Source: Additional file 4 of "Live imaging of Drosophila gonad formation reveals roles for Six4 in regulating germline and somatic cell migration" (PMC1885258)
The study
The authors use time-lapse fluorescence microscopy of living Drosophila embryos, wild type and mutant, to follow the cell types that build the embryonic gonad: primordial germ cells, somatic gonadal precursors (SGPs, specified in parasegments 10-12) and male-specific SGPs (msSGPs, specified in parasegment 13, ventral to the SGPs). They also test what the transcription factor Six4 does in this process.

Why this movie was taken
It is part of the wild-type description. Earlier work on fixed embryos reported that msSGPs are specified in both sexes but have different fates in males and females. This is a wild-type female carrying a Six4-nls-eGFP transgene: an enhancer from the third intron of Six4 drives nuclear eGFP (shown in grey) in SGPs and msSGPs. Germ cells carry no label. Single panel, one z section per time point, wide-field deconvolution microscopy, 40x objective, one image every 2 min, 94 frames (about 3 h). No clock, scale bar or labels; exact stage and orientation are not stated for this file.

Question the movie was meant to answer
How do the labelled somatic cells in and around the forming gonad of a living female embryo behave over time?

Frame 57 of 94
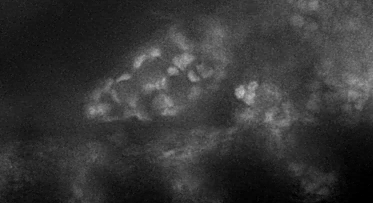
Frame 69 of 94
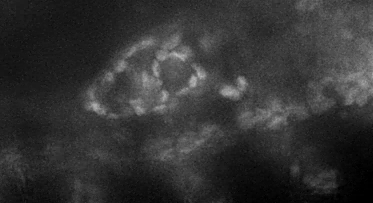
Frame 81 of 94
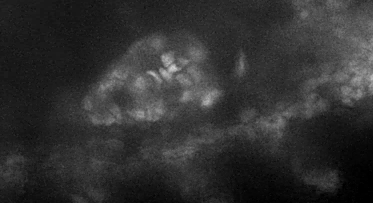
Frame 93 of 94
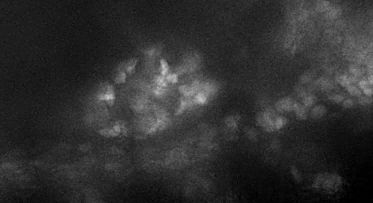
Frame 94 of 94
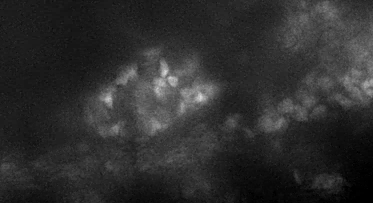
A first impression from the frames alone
The partner cell travels away as a spindle aligned with its path, then gives way to a faint granular patch. Seen: an upright, tapered nucleus (frames 78-81) becomes brighter and shorter while moving along its long axis (frame 83). A dim, ragged patch lies further away at frame 86, and a still fainter one near the haze at frame 88. The notes mainly weigh death against loss of focus. The alignment of shape with motion also allows a living msSGP migrating away from the gonad, a possible female fate other than death on the spot. Brightening then dispersal could equally be condensation and phagocytosis.

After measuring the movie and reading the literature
Labelled cell leaves fly ovary, turns and fades
In one living female fly embryo, a labelled cell that had reached the forming gonad moved quickly away, as the authors already report; it then seems to turn backwards as a wide, fading patch, and this movie cannot tell whether it lived, died or was swallowed.

Whether this cell lived or died cannot be tested in this movie: it is one cell in one section, without a caspase, membrane or macrophage marker. My main test for a living cell, conserved light, also did not survive correction of the background.

What is seen is clear. Two strongly labelled nuclei reach the back of a female gonad as a touching pair and part. One joins the gonad; the other becomes an upright spindle and leaves. It moves 34 px in 18 min, 2.6 degrees from vertical, with its long axis within 18 degrees of vertical in 9 of 10 frames, in bursts and pauses. Field drift is too small to explain this. The nucleus then shortens and its peak roughly doubles. Corrected sums show that total light also rises, by about 30-40% between frames 81-82 and 84-85. That could be a nucleus coming into the section or real condensation.

At frame 86 the spindle site is empty and a wide patch lies to its right. It moves posteriorly, nearly at right angles to the earlier path, until about frame 90. The light at frame 86 is between 0 and 32% lower than at 85, depending on method, and about 35-40% lower at 87-88. Blur reproduces the patch's granularity or its peak, but not both with one value. A faint spot already present at frame 85 near the patch position leaves room for a different object. So alignment of shape with motion holds for the dorsal leg only, and identity across the jump is inferred.

The other movies do not settle it. In the wild-type male, two nuclei leave the posterior cluster. The first goes diffuse, sharpens, then appears as two small bodies that fade; the second dims steadily. This supports departure in both sexes, but not survival: fragmentation or leaving the imaged volume would look alike. Fixed females do contain Eya-positive, caspase-positive cells behind the gonad.

The departure itself is published. Figure 2C marks this same cell to 170 min and its legend says some cells move rapidly away; the authors noted detachment in males and favoured a small, distinct population of unknown function. That weakens the idea of a female-specific fate. What is left is the uneven motion, possible turn and fading patch of one cell. I give about 55% to a living cell that turns and tilts, flattens or defocuses, 30% to death with engulfment, and 12% to an unrelated patch. A z-stack with caspase and macrophage markers would decide.

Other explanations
(a) Dying cell condenses and is engulfed or carried away by a macrophage (30%). For: shortening with a real rise in measured light, then a wide patch with less light; female msSGPs die; Eya/cleaved-caspase-3 cells lie behind female gonads (Fig 5C); the first male departure goes diffuse (189-190), sharpens, then appears as two small bodies (193-197) that are nearly gone by 198-200, and the second shrinks and dims through 216, which fits fragmentation, though overlap of two cells or leaving the stack is also possible. Against: directed travel precedes any change; no fragments seen in the female. (b) The spindle leaves the section and an unrelated patch enters (12%): for, the faint spot at frame 85 and the 19 px jump; against, with the tracked object masked no second blob crosses the gap at 76-92 except that spot, and none remains at 86. (c) Lysis on the spot (3%): against, the old site is empty and the patch is displaced and moving. (d) Drift, splice or display scaling: small field shifts and no jump in frame differences; does not explain the track.

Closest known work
PMC1885258 (opened, the source): same cell, same movie, same statement that it moves rapidly away. Left as new: the uneven axis-aligned motion and the possible right-angle turn with a fading patch, in 1 cell. PMC12264712 (opened by keyword): six4-nlsRFP live marker; departing female cells not in the passages returned. PMC3530444 (opened by keyword): live SGP shapes in compaction; none returned. DeFalco 2003 (female msSGP apoptosis) not opened; known through the source and the reference list of PMC2148063 (opened by keyword). PMC2830251, PMC6516643, PMC7262594 (opened by keyword): macrophage motility and engulfment, relevant only to rival (a).

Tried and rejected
My earlier claim that brightening was only concentration of constant light is withdrawn: local background was falling, and two corrected methods show a rise of about 30-40%. The uncorrected ring method had already shown that rise. The brightest-blob scan in a check could not exclude a second object because the spindle dominated it; it was rerun with the spindle masked. The earlier use of male detachment as evidence against death is withdrawn after viewing every frame. First tracker merged the spindle with its partner and lost it; replaced. Two spots appearing suddenly at male frame 175 have no continuous track and were not counted.

